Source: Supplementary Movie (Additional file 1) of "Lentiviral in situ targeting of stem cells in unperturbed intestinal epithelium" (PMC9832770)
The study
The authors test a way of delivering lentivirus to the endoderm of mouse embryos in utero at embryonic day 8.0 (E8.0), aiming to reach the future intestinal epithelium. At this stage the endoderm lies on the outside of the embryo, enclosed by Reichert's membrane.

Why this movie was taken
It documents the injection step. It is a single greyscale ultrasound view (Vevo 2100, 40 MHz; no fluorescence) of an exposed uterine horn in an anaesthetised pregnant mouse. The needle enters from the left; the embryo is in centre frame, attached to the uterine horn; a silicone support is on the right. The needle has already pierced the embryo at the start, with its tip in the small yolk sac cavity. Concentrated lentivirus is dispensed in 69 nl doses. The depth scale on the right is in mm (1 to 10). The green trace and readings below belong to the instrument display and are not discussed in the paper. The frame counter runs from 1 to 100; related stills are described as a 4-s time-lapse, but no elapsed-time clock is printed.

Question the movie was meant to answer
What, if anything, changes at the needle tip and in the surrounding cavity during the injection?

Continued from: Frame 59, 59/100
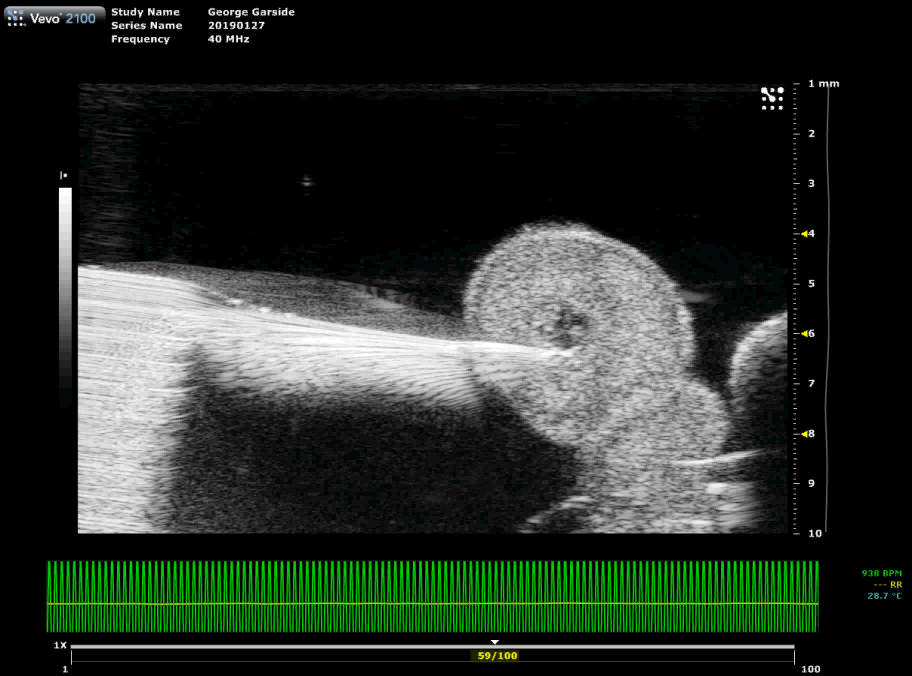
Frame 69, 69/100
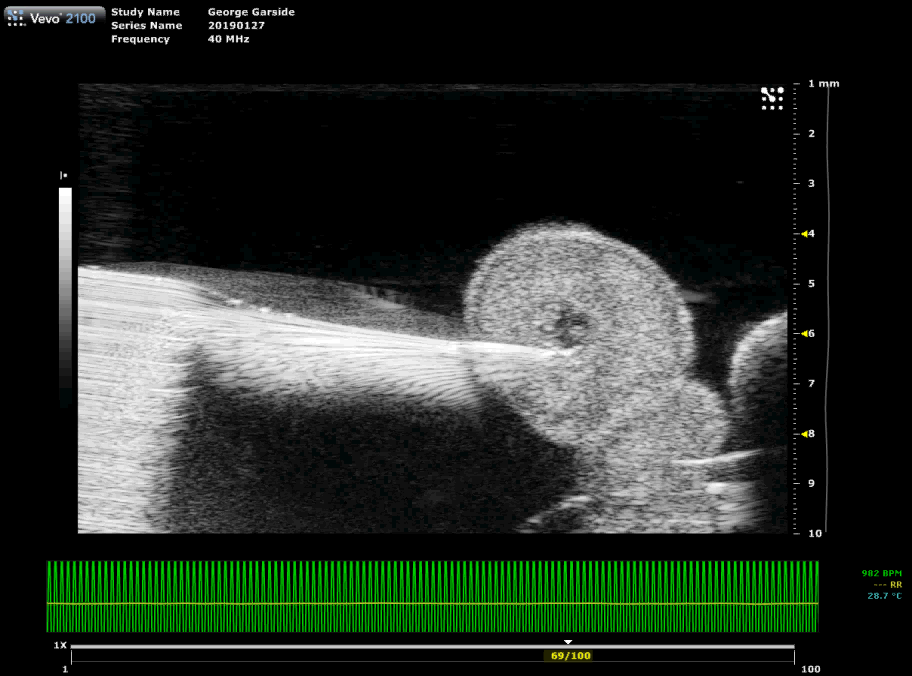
The conceptus remains at rest around the needle, but the pocket at its tip goes on changing and then holds a new form. The needle side of the pocket, a patch of about 0.05 square millimetres, becomes as bright as the surrounding tissue over the first few frames and stays so, leaving a narrow dark wedge on the far side. Meanwhile the total extent of the echo-poor space does not grow, the decidual contour does not expand, and no plume spreads from the tip.

A breath cannot explain the timing, since no lift occurs until the last frame. A small release that moves a membrane or stirs the fluid remains possible. So does a slow shift of tissue relative to the imaging plane: the decidua and horn creep by about 0.01 to 0.02 mm, the needle settles slightly, and later in the interval the decidual speckle and the upper clefts change gradually too. The most local and abrupt part of the change came first, at the tip, which leaves the two readings open.

In the last frame the embryo or membrane echoes, including the small ring on the needle's side, begin to sharpen as the tissue starts to rise by about 0.01 mm. The earlier spacing of 33 frames predicts a third breath now. Persistence of the narrowed pocket after it would show that the change is not a passing breathing effect; exposure of the endoderm to virus remains undemonstrated.

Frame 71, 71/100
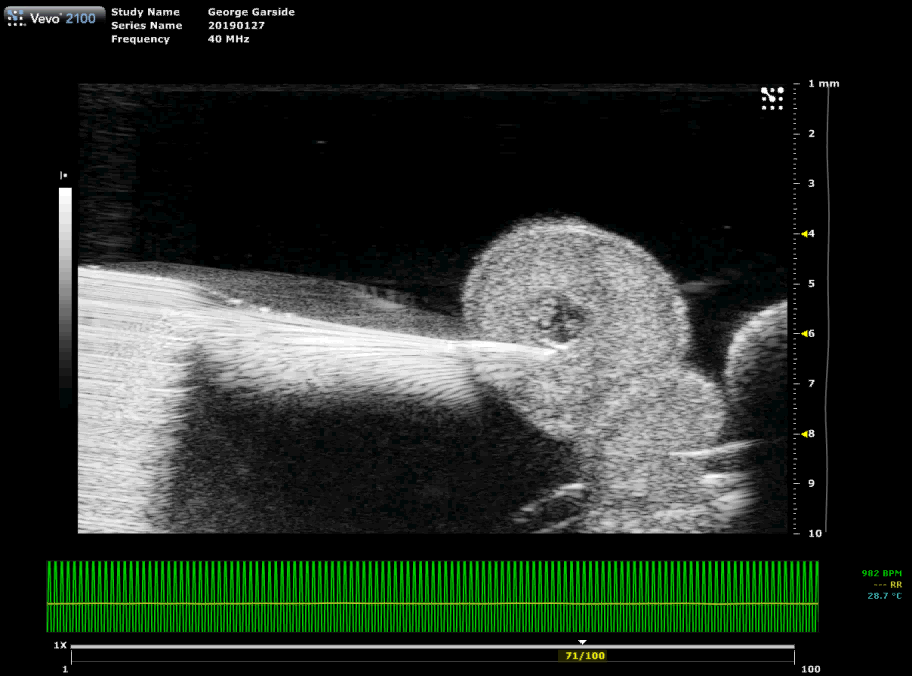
The mother takes a third breath, as predicted, and it carries the conceptus passively upward. The lift comes about 32 frames after the second, close to the earlier spacing of 33, and this regularity makes handling of the preparation an unlikely cause. Movement is slight at first, then abrupt: the silicone support rises by roughly 0.2 mm and the horn nearly as much, while the decidua rises about 0.11 to 0.18 mm and shifts 0.05 to 0.08 mm toward the needle. The part of the conceptus nearest the needle again moves least, consistent with slight restraint there or with its attachment to the horn.

The final sharpening of the embryo or membrane echoes just before this lift fits its onset. The narrowing of the pocket at the tip does not, because it was complete several frames before anything rose. As the cavity rides up, that pocket partly reopens in view, so some dark fluid persists just outside the resting slice. The short bright echo at the needle's end lifts again and makes the end look blunter, as at the second breath's peak. No plume or clear enlargement appears, so endoderm exposure to virus remains undemonstrated.

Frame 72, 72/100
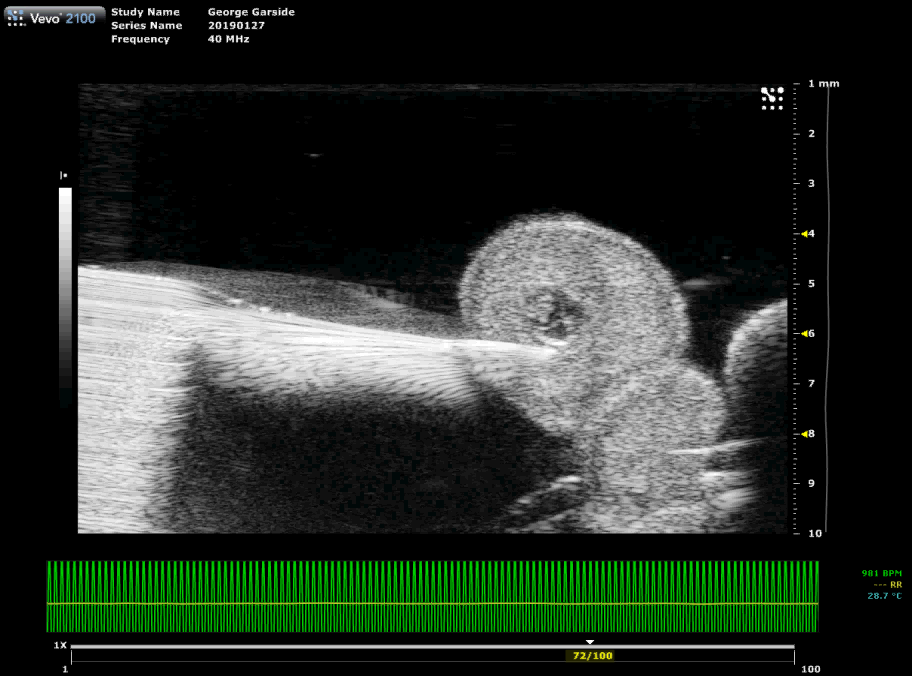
The third maternal breath is near its peak, and the conceptus now catches up with its surroundings. The decidua rises about 0.08 mm and moves slightly toward the needle, while the silicone support slows, rising only about 0.03 mm. The horn also rises late, by about 0.07 mm, so the delay is largely that of soft tissue following the moving support and need not come from the needle. The outer contour shows no clear bulge.

The short bright echo at the needle's end rises with the decidua, opening a narrow gap from the nearly stationary shaft. As in the first two lifts, it is more likely an interface at the cavity floor than the needle itself, which explains the blunt-looking end at breath peaks; a little released fluid is less likely but not excluded. The embryo or membrane echoes regroup, the ring loses definition and the pocket above the tip looks more open than in the rest just before. Because this reopening comes with the lift, the pocket's outline depends strongly on the imaging slice, which makes a small slide of tissue a realistic alternative to a release for the earlier narrowing. No plume spreads, so endoderm exposure to virus remains undemonstrated.

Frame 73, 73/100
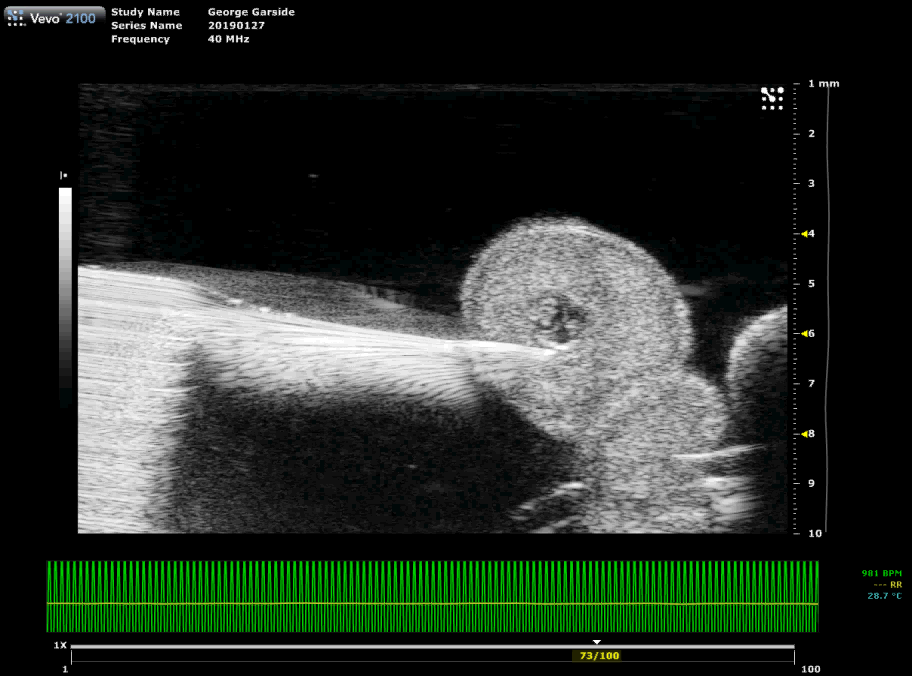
The third maternal breath has passed its peak, and the conceptus begins to sink back passively around the nearly stationary needle. The silicone support and horn fall by about 0.11 to 0.12 mm, and the decidua drops 0.08 to 0.12 mm, least around the cavity, while moving about 0.04 to 0.06 mm away from the needle. Apart from the tissue beside the needle, the conceptus falls almost in step with its surroundings, so a general drag by the needle is not needed to explain the movement.

The short bright echo at the cavity floor descends and shifts with the decidua, narrowing its gap from the shaft. Having followed the tissue both up and down, it is better explained as a tissue interface than as released fluid. The embryo or membrane echoes regain a more separate, partly ring-like arrangement around the dark pocket, as they did when the second breath ended, so a returning image slice is the likely cause. The cavity does not enlarge and no plume spreads; endoderm exposure to virus remains undemonstrated.

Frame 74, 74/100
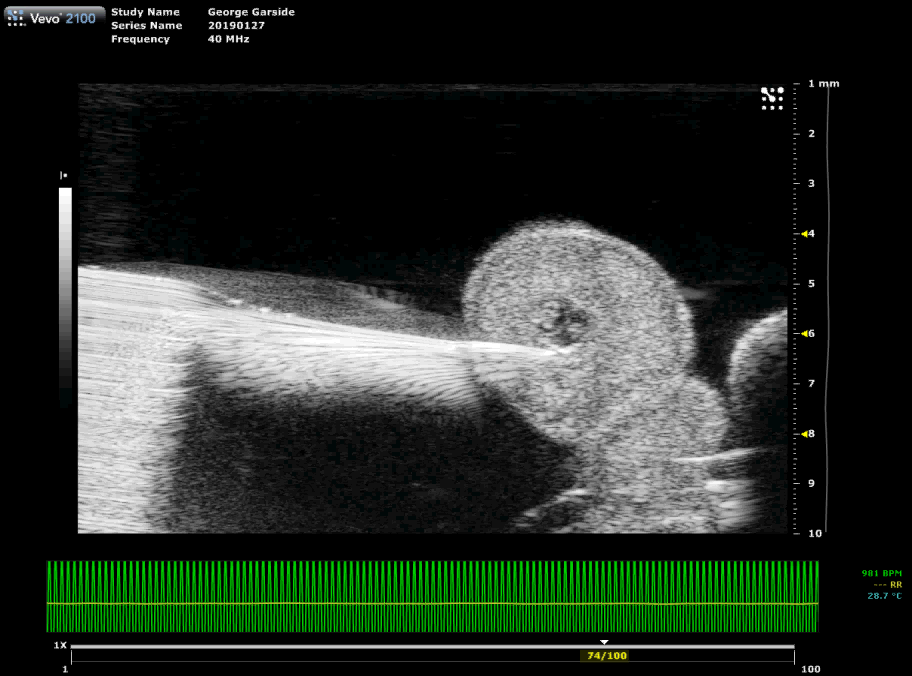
The conceptus keeps sinking back passively as the third maternal breath ends, nearly in step with its surroundings. The decidua drops by about 0.07 mm and moves somewhat more than half as far away from the needle, while the silicone support and horn drop by 0.06 to 0.08 mm.

The short bright echo at the cavity floor descends with the decidua and nearly rejoins the stationary shaft, restoring the thin, pointed tip seen as the second breath ended. This further favours a tissue interface over released fluid. The embryo or membranes still give separate echoes, with the small ring on the needle's side and dark clefts beyond it. The pocket above the tip is refilling with echoes on its needle side, heading back toward the narrow form it took before this breath instead of the rounded form of the earlier rests. The decidua does not bulge and no plume appears, so endoderm exposure to virus remains undemonstrated; the test is whether the narrowed pocket outlasts the coming rest.

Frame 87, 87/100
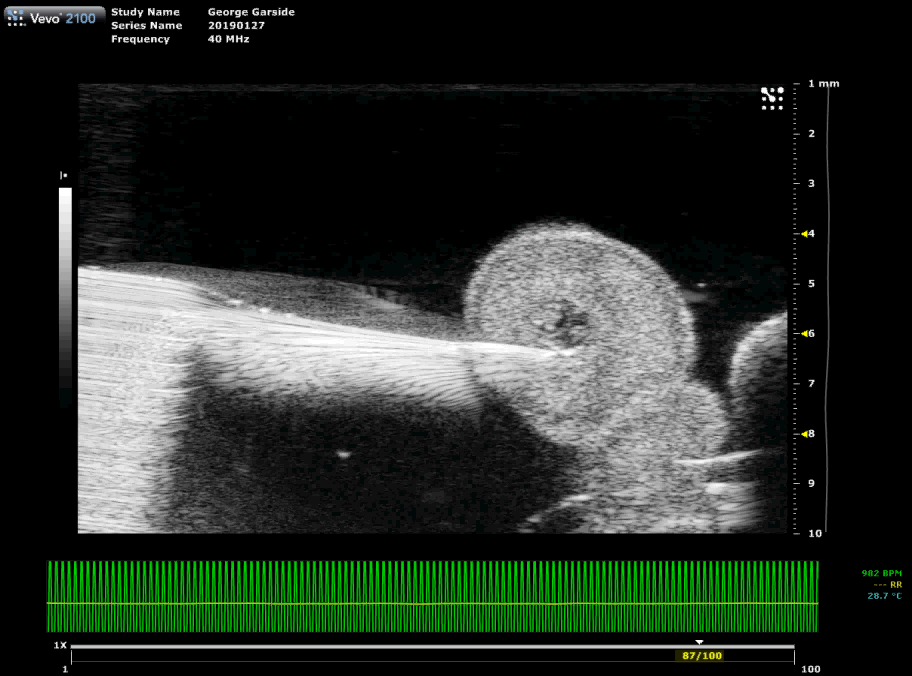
The conceptus completes its passive return from the third maternal breath and then rests around the needle. The decidua sinks about 0.04 to 0.06 mm more, mostly early on and slightly away from the needle, and the horn and silicone support settle with it.

The space around the embryo does not return to its earlier resting form. The needle side of the pocket above the tip fills with echoes again, leaving a narrow, ragged dark wedge, and the small ring of embryo or membrane echoes stays distinct beside a darker central cleft. After the second breath the pocket had come back rounded and evenly grey; this time it has not, so the change that began in the previous pause outlasts a breath. A lasting shift of membrane or fluid at the tip, perhaps caused by a small release, would do this. A lasting shift of tissue relative to the imaging plane would do it too, and is supported by the decidual speckle, which also keeps changing slowly, and by a continuing creep of the needle of about 0.01 mm. The total echo-poor extent has not clearly grown.

Bright specks in the fluid outside the conceptus lie away from the needle's entry and are probably drifting particles, not leaked virus. Endoderm exposure remains undemonstrated. At the established spacing, the next breath should fall beyond the clip.

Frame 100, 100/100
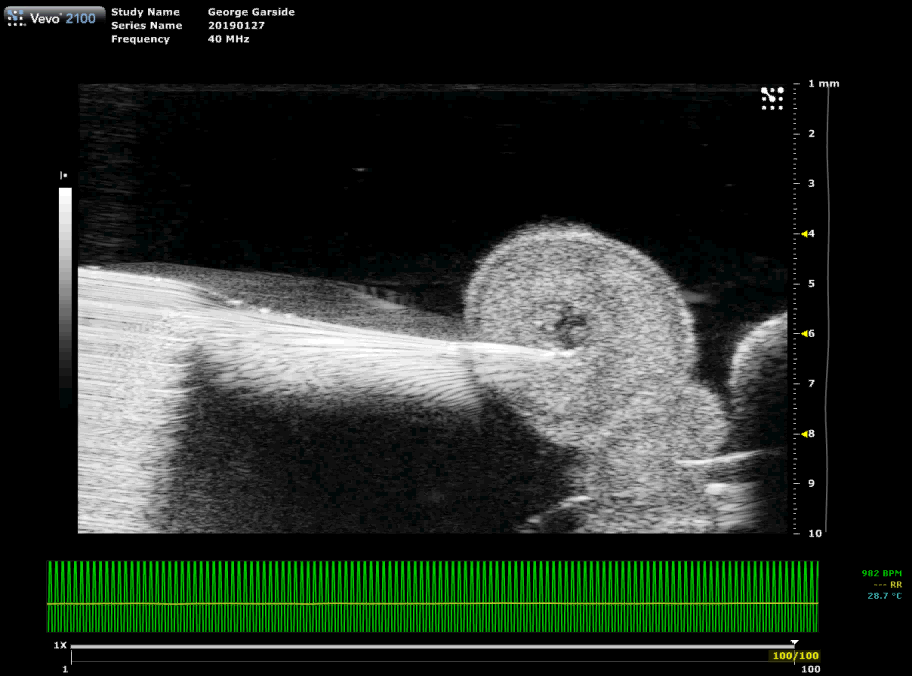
The conceptus stays at rest around the needle to the end of the clip. The decidual contour and silicone support hold position apart from a creep of about 0.01 mm in the tissue, and no fourth breath begins, as the spacing of 32 to 33 frames predicted. With breathing motion absent, the altered pocket at the tip persists: its needle side stays filled with echoes, the dark wedge stays narrow, and the small ring and darker central cleft remain distinct. No plume leaves the tip, and the echo-poor space is still about the size it was at the start.

Across the whole clip two kinds of change can be separated. The brief regrouping of echoes and the lifting of the short echo at the cavity floor follow three maternal breaths and reverse, so tissue sliding through the imaging plane explains them. The narrowing of the pocket at the tip began between breaths and did not reverse, so breathing alone does not explain it. It may mark a small release or displaced membrane, or a slow shift of needle and tissue relative to the plane; the ongoing change in decidual speckle keeps the second reading strong. The movie supports stable needle placement and a cavity that neither collapses nor visibly expands. Whether virus reached and transduced the endoderm has to be judged later, from transgene expression.

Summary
At E8.0 the mouse endoderm faces the yolk sac cavity, so virus placed there should bathe the future intestinal lining. The embryo lies in an echo-poor space of about 0.8 to 1 mm inside a compliant swelling, some 4.5 mm across, that is mostly maternal decidua and uterine wall. Some of the dark pockets may be amniotic or exocoelomic cavity, which ultrasound can already show at E7.5 (PMC1436015). In frame 1 the needle tip lies at the lower edge, beneath a rounded grey pocket.

Three brief lifts carried the conceptus, uterine horn and silicone support together, starting near frames 5, 38 and 70 and peaking at 7, 40 and 72 at about 0.15 to 0.27 mm. Their spacing of 32 to 33 frames, about 1.3 s if the clip lasts 4 s, suggests slow maternal breaths. The needle stayed almost still. Between the second and third breaths, from frame 57, the needle side of the pocket at the tip filled with echoes within about eight frames. The pocket partly reopened at the third peak, then stayed narrowed to the end.

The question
The movie answers this partly. There is no jet, plume, lasting expansion or collapse, and the decidual contour is the same in frames 1, 28 and 100. Changes near the breaths (frames 7, 40 and 72) reverse with the tissue, so a moving image slice explains them. The pocket at the tip is the exception: rounded and evenly grey at rest in frames 15, 28 and 55, it is partly filled at 59 and a narrow wedge at 66, 87 and 100. Its abrupt start at the tip during stillness makes it the best candidate for a release or displaced membrane. It is not proof, because the needle and decidua creep by 0.01 to 0.02 mm from the same time and the decidual speckle slowly changes, so a shifted slice could also cause it. In E7.5 embryos 69 nl visibly distended the amniotic cavity (PMC1436015), so a full dose retained here should probably be noticeable and is not evident. A smaller, echo-free, leaking or out-of-plane dose cannot be excluded. Virus delivery and endoderm transduction are not shown.

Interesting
First, the pocket changes at frame 57 in the pause between breaths. That it changed and stayed changed is fairly certain; that fluid caused it is a guess. At the 23 nl/s used elsewhere (PMC1436015), 69 nl would take 3 s, so a slow release could begin subtly. A logged injector trigger, a needle held without injecting, and an echogenic tracer would separate release from drift.

Second, the short echo at the cavity floor rises with the tissue and leaves the shaft at each breath peak (frames 7, 40 and 72). It may be a membrane or decidual interface, so the tip could briefly lie outside the cavity during a breath. The movement is fairly certain, but its meaning is a guess. Three-dimensional ultrasound, or tracer dye released at a known breathing phase followed by sectioning, would test this.

Third, tissue around the cavity rises less than the far side of the conceptus and the horn (about 0.17 against 0.27 mm at frame 40). The needle may be straining decidua and membranes, or the conceptus may simply tilt on its attachment; the horn also trails the support, so delay alone does not implicate the needle. Tracking tissue with and without a needle, then examining Reichert's membrane for tears, would separate these.

